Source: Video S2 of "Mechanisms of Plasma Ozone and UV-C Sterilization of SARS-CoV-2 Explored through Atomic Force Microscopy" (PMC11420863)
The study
The authors use atomic force microscopy (AFM) and single virus force spectroscopy to compare what UV-C light and ozone gas do to SARS-CoV-2 particles and to their binding to Vero E6 cells. For safety, the virus grown in Vero E6 cells was first inactivated with beta-propiolactone.

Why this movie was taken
It belongs to the baseline check of the inactivated virus. It is a high-speed AFM recording of a SARS-CoV-2 particle on mica; no UV-C or ozone treatment is mentioned for it. In the paper's main AFM imaging, particles were held on mica in buffer by nickel ions; the exact high-speed AFM conditions are not given in the main text. There is one panel and no fluorescent marker. The colour presumably shows height, brighter being higher, but no colour scale is given. The printed clock runs from 0 to 148.28 s, about 0.44 s per frame. Scale bar 50 nm.

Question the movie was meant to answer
What do the shape and surface of an inactivated virus particle look like over time in repeated scanning?

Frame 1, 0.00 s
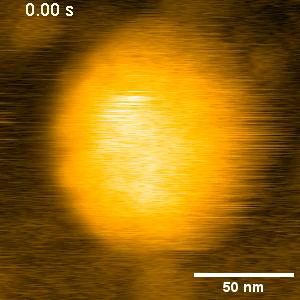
A single SARS-CoV-2 virion sits on mica: a lipid envelope stolen from its host cell's internal membranes, carrying M and E proteins and trimeric spikes, wrapped around genomic RNA packed with nucleoprotein. In an infectious particle, the spikes swivel on flexible stalks and bind ACE2, as on Vero E6 cells, before the envelope fuses with the host membrane. Beta-propiolactone alkylates nucleic acid and, to some extent, protein, so this virion should be unable to replicate. In tomography of virions treated this way the envelope stays whole, but about half to three quarters of the spikes are postfusion rods that have lost their receptor-binding S1 heads (PMC8640741, PMC7557167). Repeated scanning asks whether the shell keeps its shape and what its surface does while the tip taps it.

At the outset the virion looks intact: one closed, slightly oval dome, roughly 95 by 110 nm, with its highest region somewhat off-centre and no collapse or rupture. That fits a coronavirus envelope, although the finite tip widens the outline and adsorption may flatten the particle. No individual spike can be resolved. The streaky crown could come from mobile spikes swept by the tip, but the ragged flank on one side suggests the tip is also tracking a steep slope poorly. Faint low material on the surrounding mica may be shed protein or medium residue; its identity cannot be told here.

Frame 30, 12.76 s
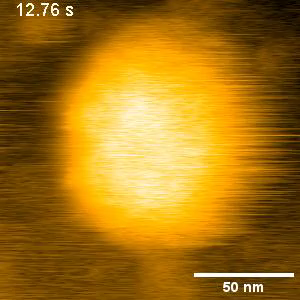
The virion holds together under about 29 passes of the tip: its outline stays a closed oval of nearly the same size, with no dent, leak or detachment. Its envelope probably absorbs this load or springs back between passes, and its attachment to the mica holds. In other AFM work, SARS-CoV-2 deforms easily and its nucleoprotein-RNA appears to add little stiffness (PMC8178396), while tomography shows no distinct M layer under the membrane (PMC7676268), so the lipid bilayer with its embedded proteins probably carries most of the load.

The summit now reads higher over a broader area, but it has varied from scan to scan and was dimmer at about 2 s. The flanks brighten and dim with the summit as one, which a swelling shell would not do without moving its outline. Each scan also fills nearly the whole display range, so a single high streak on the crown makes the rest of the virion look lower. The brighter summit is therefore probably a display effect rather than swelling. The streaks themselves change position between scans, as mobile spikes might, though momentary tip instability looks the same. The ragged flank stays on one side throughout, which strengthens the tip-tracking explanation. The faint neighbouring material also persists, so it is adsorbed rather than drifting freely.

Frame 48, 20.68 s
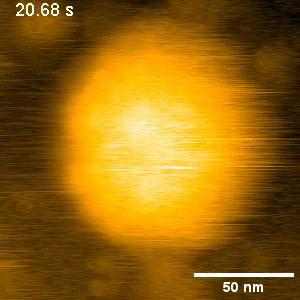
The virion keeps its shape through about 18 more passes, with an unchanged oval outline, no pit and no spilled material. Its summit reads lower again at 20.68 s, but this is probably not an indentation. A bright streak crosses the crown in that scan and takes up the top of the display range, and the flanks dim along with the summit, as a restretched display would make them. An envelope pressed in by a firmer tap should lower the summit more than the flanks, and it does not.

One part of the crown, off-centre, stays among the highest through most scans, so it is probably real relief, such as uneven packing beneath the envelope or a group of surface proteins. At 16.72 s the crown briefly breaks into several brighter lumps that do not persist. Spikes leaning in and out of the tip's path could do this, but none is resolved, and changing tip contact would look similar.

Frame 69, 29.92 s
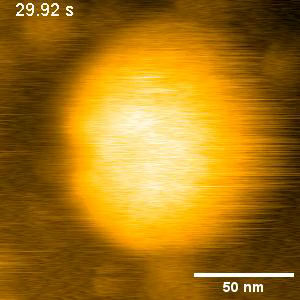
The virion is mechanically steady through about 21 more passes: its envelope stays a closed oval with no pit or spilled contents, and it remains fixed beside the same faint adsorbed patches. Its summit reads high at 22 to 24 s, dips, recovers at 26.84 s, dips again at 28.16 s and is high and broad at 29.92 s. The flanks rise and fall with it, and at 28.16 s a bright streak again crosses the crown, so most of this flicker is the display being restretched around the highest point of each scan. It gives no evidence that the shell deforms and recovers within a second or two.

The off-centre high part of the crown returns in nearly the same place, strengthening the case for lasting relief on the virion. A shallow notch, only 1 to 2 nm deep, in the flank opposite the ragged one also recurs in several scans, perhaps a local dip in the envelope or a gap between surface proteins. The isolated bright streaks do not recur in place, so they cannot be assigned to particular spikes.

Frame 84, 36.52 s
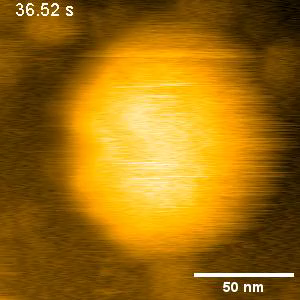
The virion rides out about 15 more passes with its envelope closed and its oval outline nearly unchanged, still fixed beside the same adsorbed patches. Its summit stays high and broad until about 34 s, then reads lower at 35.64 and 36.52 s, within the range of the earlier display-driven flicker; fresh bright streaks on the crown in those scans again use up the display range.

From about 35 s the streaks off the ragged flank become shorter by several nanometres, and that side of the virion ends more cleanly. The tip probably follows the steep slope better. Firmer tapping would do this, but the summit does not sink beyond what the flanks predict, so the frames do not show the crown being pressed down, and nothing suggests a loss of contents.

The off-centre high part persists, joined in several scans to a second high area by a bent ridge, and the shallow notch opposite the ragged flank also recurs. Both therefore look like lasting surface relief, but their molecular basis stays unresolved.

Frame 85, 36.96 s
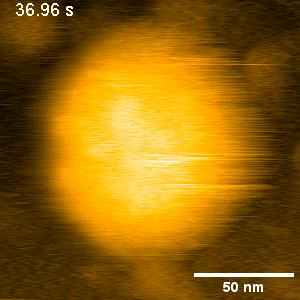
The virion itself probably does not move here, although it appears about 9 nm to one side within a single scan. The faint adsorbed patches around it shift the same way by a similar amount, so the scanned area has most likely moved under the tip, through drift or recentring. A virion sliding or rolling on mica would have left those patches behind or changed its position among them. Its attachment therefore still holds, and its envelope stays a closed oval of nearly the same size.

The bent high ridge on the crown and the small high spot beside it travel with the outline, which strengthens the case that they are relief on the virion rather than an artefact tied to the scan position. They cannot be assigned to spikes or to packing beneath the envelope.

Two long bright streaks run off the crown toward the ragged flank in this scan. They belong to single passes of the tip, and by topping the display range they account for the modest look of the summit.

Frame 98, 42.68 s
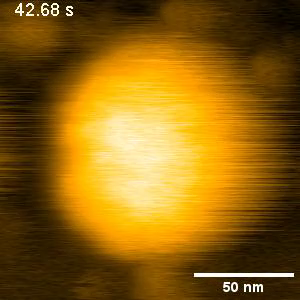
The virion most likely keeps its size and shape through about 13 more passes, even though it seems to spread on its ragged side. The smear there grows from about 41 s, and by 42.68 s streaks at the level of the virion also cross bare mica on its opposite side. Envelope spreading or spike extension could not readily put them there; a tip that leaves the steep flank and lands late could. The opposite flank does not bulge outward, which argues against swelling, and the adsorbed patches stay beside the virion, so its attachment still holds.

The summit flickers through this interval, bright at about 40 s, low at 41.36 s when a streak crosses the crown, and bright again at 42.68 s. It follows the display range rather than the length of the smear, so the two do not point to a common change in tapping force. The bent ridge on the crown persists but blends into the broader summit by 42.68 s, with no pit or spilled contents and no resolved spike.

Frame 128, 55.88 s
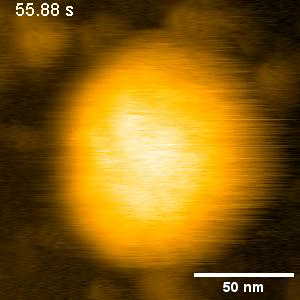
The virion comes through about 30 more passes with its envelope closed and its outline nearly the same. The apparent spread on its ragged side largely reverses: the streaks over bare mica on the opposite side fade by about 51 s, and the smear off the ragged flank shortens. An envelope that had truly spread would be unlikely to retract so neatly, so this supports late tip landing. With the streaks gone, low patches on the mica show more clearly; they were probably there already rather than newly shed.

The summit does not follow the smear. It is lower at 44.88 s, when bright streaks cross the crown and the flanks dim too, and after about 49 s it steadies at a high level as such streaks become rare. Display scaling therefore explains most of the flicker, and no elastic indentation need be invoked.

The virion and patches drift together by about 5 nm, so its attachment holds. The off-centre high part of the crown persists, still without a resolvable spike.

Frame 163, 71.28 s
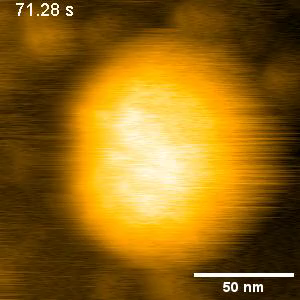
The virion does not visibly change through about 35 more passes: its envelope remains a closed oval with no pit or spilled contents. It shifts only a few nanometres together with the adsorbed patches, so its attachment still holds. The ragged-side smear is shorter around 61 to 63 s and longer again by 71.28 s, as varying tip tracking would produce.

The crown's relief is the most informative part. The high off-centre area and bent ridge keep their arrangement, and at 71.28 s the ridge reads as a few lumps roughly 10 to 20 nm across. In tomography of other virions, nucleoprotein-RNA assemblies are cylinders about 14 nm wide that often lie against the envelope (PMC7676268), while postfusion spikes on beta-propiolactone-treated virions are rods about 21 nm long and 9 nm wide that tend to cluster (PMC8640741), so size cannot separate them. Freely swivelling spikes should blur within one 0.44 s scan; such lasting relief therefore suggests packed contents under the envelope or a stiff or immobilised group of surface proteins. The shallow notch in the opposite flank also recurs, clearest around 58 to 66 s, so it too probably belongs to the virion.

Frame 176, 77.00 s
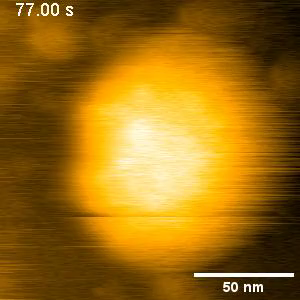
The virion stays closed and attached through about 13 more passes, with an oval outline of nearly the same size and no spilled material, moving only a few nanometres together with the adsorbed patches. The thin dark line that cuts across its lower flank at 77.00 s is probably not a crack in the envelope. The apparent height sinks over about 2 nm of successive scan lines and then snaps back within a single line, along the crossing of the virion from one flank to the other. A gap in a membrane seen through a finite tip should have two rounded sides, so a brief fault in the tip's tracking, ended by an abrupt recovery, is more likely. A true rupture should reappear or widen in later passes.

The crown's off-centre high spot persists, and the shallow notch opposite the ragged flank recurs, clearest at 72.16 and 75.24 s. The lumps I described at 71.28 s do not last as separate bodies: they join a bent ridge by 73.92 s and then a broad plateau. The argument for immobile relief therefore holds for the high spot better than for those lumps, whose changes could reflect mobile surface proteins, slight envelope deformation or varying tip contact.

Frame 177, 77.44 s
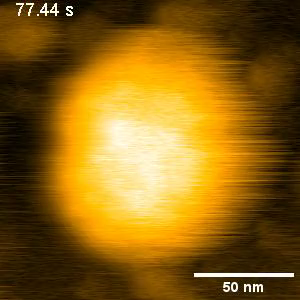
The virion's envelope is probably intact, as the thin dark line across its lower flank is gone on the very next pass and the flank there is smooth and continuous. A real tear could reseal, but a few scan lines of tip instability explain it more simply, as I suspected.

The virion also seems to jump about 10 nm within this scan, away from its ragged side. The adsorbed patches shift the same way by a broadly similar amount, so the scanned area most likely moved again, as at 36.96 s, and the virion's hold on the mica is unbroken. Its off-centre high spot moves with the outline and keeps its place on the crown to within a few nanometres, further supporting relief that belongs to the virion, whether packed contents or immobilised protein.

The mica opposite the ragged flank reads lower, but a changed height reference fits better than material being cleared, because the neighbouring patches remain. The notch in that flank is faint to the eye in this pass but still 1 to 2 nm deep, as in the scans before it.

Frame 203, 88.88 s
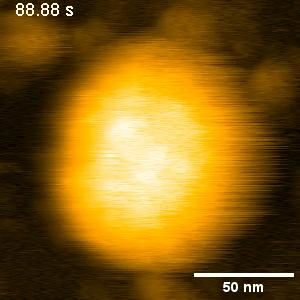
The virion still holds its shape through about 26 more passes: the envelope stays a closed oval with no pit or spilled contents, and the dark line seen at 77.00 s does not reappear in the passes examined, further evidence against a tear. The virion moves only a few nanometres, broadly together with the adsorbed patches, so its attachment holds.

The ragged-side smear lengthens around 83 to 85 s while streaks cross the bare mica on the opposite side, then both recede by 88.88 s. This repeats the earlier cycle and again points to late tip landing rather than envelope spreading.

The off-centre high spot recurs, most compact at 88.88 s, but merges into the plateau at 79.20 s and wanders by about 5 nm against the outline. I would therefore soften "fixed" to "confined": packed contents under a slightly yielding envelope, or tethered surface proteins, could both do this, as could uneven tip contact. The shallow notch returns at 79.20 and 87.12 s, restoring some confidence that it belongs to the virion.

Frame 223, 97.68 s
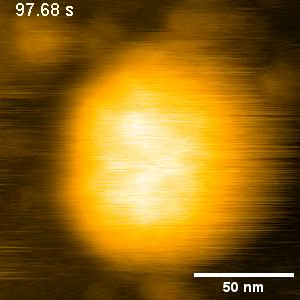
The virion stays closed and adsorbed through about 20 more passes, with nearly the same oval outline and no pit or spilled contents. It drifts about 5 nm toward its ragged side and the clearest neighbouring patch moves with it, so the scanned area is shifting and the virion's attachment holds.

Streaks build up over the bare mica opposite the ragged flank from about 92 s and are strongest at 97.68 s. Leaked contents should form a deposit that stays put from scan to scan, whereas these lines change position, so late tip landing again fits better. The patch beside the ragged flank also fades only as the streaks strengthen, so it is probably masked rather than detached.

The off-centre high spot keeps its place on the crown to within a few nanometres, supporting confined relief. A second high area nearer the centre recurs but changes shape, as yielding envelope or mobile surface proteins might. The notch shows at 90 to 92 s but smooths out by 96 s, when poorer tracking could hide it.

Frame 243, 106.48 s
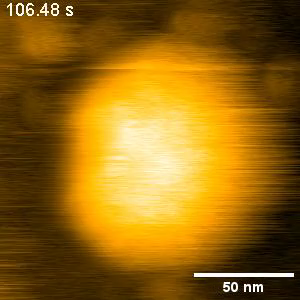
The virion stays closed and attached through about 20 more passes, with nearly the same oval outline and no pit or lasting spill beside it. The adsorbed patches keep their places around it, and the one beside the ragged flank is still there and slightly clearer by 106.48 s, which supports masking rather than detachment at 97.68 s. The long smear off that flank persists while the streaks over the opposite mica mostly fade by 100.76 s, so the two do not always rise and fall together.

The crown is less constant than the outline. Its off-centre high spot recurs but moves about 5 nm against the outline and patches, and by 106.48 s a second high area near the centre is as prominent. Yielding packed contents or tethered surface proteins could do this, as could changing tip contact. The notch returns at 102 to 103 s, again favouring real relief. The thin line across the upper flank at 106.48 s continues onto bare mica, so a tip jump is likelier than a tear.

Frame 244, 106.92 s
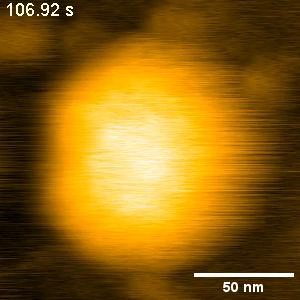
The virion almost certainly stays where it is on the mica, although it appears about 10 nm farther from its ragged side within one scan. The adsorbed patches around it shift the same way by nearly the same distance, which a sliding or rolling particle would not produce. This is another abrupt jump of the scanned area, like those at 36.96 and 77.44 s. After the slow drift toward the ragged side noted at 97.68 s, deliberate recentring is plausible.

The envelope remains a closed oval of similar size, and the thin line across its upper flank is gone, which again favours a tip jump over a tear. Both high areas on the crown travel with the outline and keep their spacing to within a few nanometres, supporting relief carried by the virion, whether packed contents or tethered protein.

The mica opposite the ragged flank reads lower, and a very faint patch there is no longer distinct; a changed height reference could hide it, so removal cannot be claimed.

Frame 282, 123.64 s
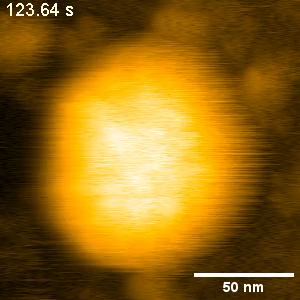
The virion keeps its shape and its grip on the mica through about 38 more passes: the envelope stays a closed oval with no pit or spill, and its place among the adsorbed patches barely changes.

The streaks over the opposite mica are dense until about 114 s, then fade, and the ragged-side smear shortens over the same period, most likely because the tip follows the steep slope better. The virion's far edge does not retract, so this is not shrinkage. The patch beside that flank now stands out clearly where it was before, confirming that it had been masked rather than detached.

The summit looks slightly broader, but with the display restretched in each scan this small change says nothing about tapping force or the shell. On the crown, the off-centre high spot keeps its place, but the relief nearer the centre rearranges: two lobes parted by a side indentation at 112.64 s become a patchy plateau by 123.64 s. Tethered surface proteins or a slightly yielding envelope could do this, as could changing tip contact; no spike is resolved.

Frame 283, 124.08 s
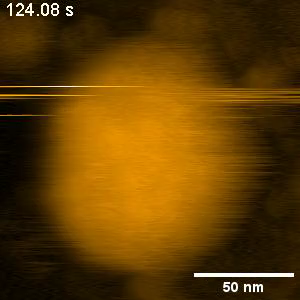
The virion has almost certainly not collapsed, although its whole dome reads much lower within one scan. Its oval outline and its place among the adsorbed patches are unchanged, and those patches dim with it. The dimming covers the parts of the virion scanned both before and after a few very high lines near its upper flank, and everything shrinks by the same factor, to about 0.6 of its previous contrast. This is what a height display stretched to each scan's tallest point would do; a deflating envelope would not dim its neighbours too.

The high lines begin over the mica opposite the ragged flank and run onto the virion, with weaker ones beyond its other side. They are only a scan line or so thick, so a brief tip instability is likeliest. A loose molecule caught by the tip is possible, but spikes on the virion could not reach that far.

This is an extreme case of the scan-to-scan flicker of the summit. The crown's relief is too compressed here to judge.

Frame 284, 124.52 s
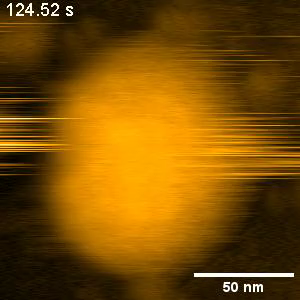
The virion did not collapse at 124.08 s: on the next pass its dome regains some of its apparent height, about a third of what it seemed to lose, while its oval outline and place among the adsorbed patches stay nearly the same. An envelope that had emptied would be unlikely to refill within 0.44 s, and dome and patches still share one reduced contrast, about 0.7 of normal, so this fits the rescaled-display explanation with the tallest stray lines now less extreme.

The tip's contact has become less stable, however. Dense high streaks cross the bare mica on both sides of the virion's upper and middle part, yet its crown between them stays smooth and its lower part is scanned fairly cleanly. Ruptured contents or extended spikes would not readily make such thin, separate lines that far from the envelope on both sides. A tip that leaves the ragged flank and fails to land before the line ends is likelier, although loose material caught on the tip could contribute. The flattened crown shows no reliable relief, so nothing new can be said about spikes or packing.

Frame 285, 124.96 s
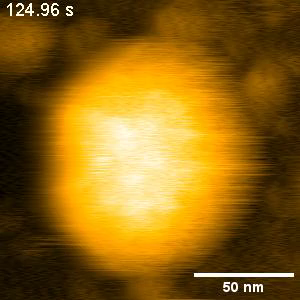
The virion comes out of the unstable episode with its envelope closed, its oval outline nearly the same and its hold on the mica intact. Within one pass its dome regains full apparent height and the adsorbed patches brighten with it in their old places. This fits a display rescaled once the tallest stray lines disappeared; a reinflating envelope would not brighten its neighbours.

The dense streaks vanish from both sides and leave no deposit on the mica opposite the ragged flank, so leaked contents are unlikely. The tip has regained contact, perhaps by shedding something loose or through a feedback change; these frames cannot separate the two. A modest smear remains on the ragged flank, as before the episode.

The crown again shows a patchy plateau with an off-centre high area and smaller lumps, much like that at 123.64 s. Its relief was therefore probably hidden rather than erased, but whether packed contents or surface proteins make it stays unresolved.

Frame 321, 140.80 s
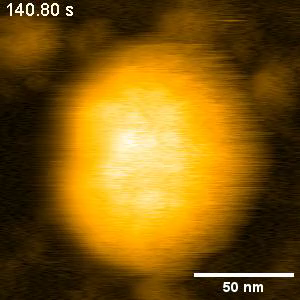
The virion's shell bears no visible lasting mark of the unstable episode, but the relief on its crown is rearranged within a few seconds of it. Through about 36 more passes the envelope stays a closed oval of nearly the same size, with no pit, spill or delayed collapse. It appears about 4 to 5 nm farther toward its ragged side, but the adsorbed patches shift similarly, so its hold on the mica persists.

The crown still resembles its earlier self at 125 s. Between about 126 and 130 s the off-centre high spot settles about 5 nm from its former place, along the notched flank and toward the virion's middle, although the outline does not shift that way. The new arrangement then lasts to 140.80 s, and a second lump some 15 to 20 nm farther along comes and goes, distinct at 132.88 s. The relief had been steadier over the preceding half-minute, so this is more than scan-to-scan flicker.

Tethered surface proteins sliding in the fluid envelope, or nucleoprotein-RNA resettling beneath it, could produce this. A small change at the tip's end after the instability could also redraw the crown, although the notched flank remains as steep as before and the clearest patch keeps its form. The timing suggests the disturbance played a part but does not prove it, and no spike is resolved.

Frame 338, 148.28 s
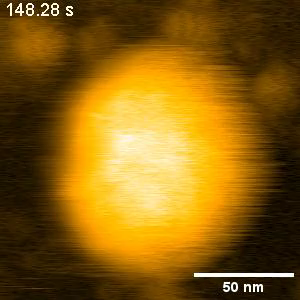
The virion ends the recording, after roughly 337 scans, with its envelope still a closed oval of nearly the starting size, with no pit or spilled contents. It stays adsorbed: one neighbouring patch shifts about 5 nm, but the others barely move, which fits slight scan distortion. The longer fringe on the ragged flank is thin separate lines rather than a smooth bulge, so late tip landing remains likelier than envelope spreading.

The crown keeps the arrangement it took on after the unstable episode. The off-centre high spot stands out until about 142 s, the neighbouring lump some 15 nm away becomes highest at 144.32 s, and the first spot is prominent again by 145.64 s. The two thus alternate in height while staying in place, which may also explain some of the wandering I described earlier. Tethered surface proteins, shifting packed contents or variable tip contact could each cause this.

This inactivated particle thus keeps its overall shape under gentle repeated tapping, though this shows nothing about spike function, and no spike was resolved.

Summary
A SARS-CoV-2 virion is a host-derived lipid envelope with embedded M, E and spikes, around RNA packed with nucleoprotein. Beta-propiolactone should stop it replicating and leave the envelope whole, but in tomography of virions treated this way about half to three quarters of the spikes are postfusion rods without their receptor-binding heads (PMC8640741, PMC7557167). Adsorbed on mica, this virion stays a closed oval, roughly 95 by 110 nm (widened by the tip), through about 337 scans over 148 s, with no pit, spill or detachment. Its envelope probably bears the tapping or recovers between passes.

Abrupt shifts at 36.96, 77.44 and 106.92 s carry the neighbouring adsorbed patches too, so the scanned area moved rather than the virion. Summit flicker, strongest in the first 50 s, mostly follows the display being restretched around each scan's highest point, because the flanks change with it. At 124.08 s the dome seems to sink, but dome and patches dim by one common factor and recover by 124.96 s, so it did not collapse. What does change is the crown: its pattern of relief evolves slowly, then shifts by about 5 nm and rearranges between about 126 and 130 s, and stays rearranged.

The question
The movie answers partly. Overall shape is clear: the outlines at 0.00, 36.96, 77.44, 123.64 and 148.28 s nearly match, so this inactivated particle stays closed and approximately the same size under repeated scanning. The surface is less clear. It carries lasting uneven relief, with an off-centre high area present from start to end amid changing lumps, but no individual spike is resolved. Other AFM work on native virions likewise saw blurred, smooth particles without clear spikes (PMC8178396). Because the display is restretched in each scan and has no height scale, summit height cannot be measured. The ragged flank is mostly a tip-tracking effect. One particle, with no untreated comparison, cannot show that inactivation preserved native structure, and the images do not test spike binding.

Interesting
1. The off-centre high area travels with the virion through all three scan shifts and recurs throughout. Nucleoprotein-RNA cylinders about 14 nm wide lying against the envelope (PMC7676268), or a cluster of postfusion spikes, could cause it. I am confident it belongs to the virion, but not of its identity. Imaging the same particle before and after removing spikes with protease, alongside cryo-tomography, would help.

2. The crown rearranges within a few seconds of the unstable episode at 124 s, while the outline does not. Surface proteins may have slid in the membrane, or contents resettled beneath it. I am fairly confident the pattern changed, but not of the cause, since a slight change of the tip would also redraw it. Imaging a rigid reference particle before and after such an episode, and repeating it at stepped tapping force, would test this.

3. Low patches persist beside the virion throughout. They could be shed spikes, including S1 lost in the postfusion change, membrane fragments or medium residue. I am confident they are adsorbed, not of their origin. Imaging virus-free medium and gradient-purified virus, then adding anti-spike or anti-M antibodies, would separate these.

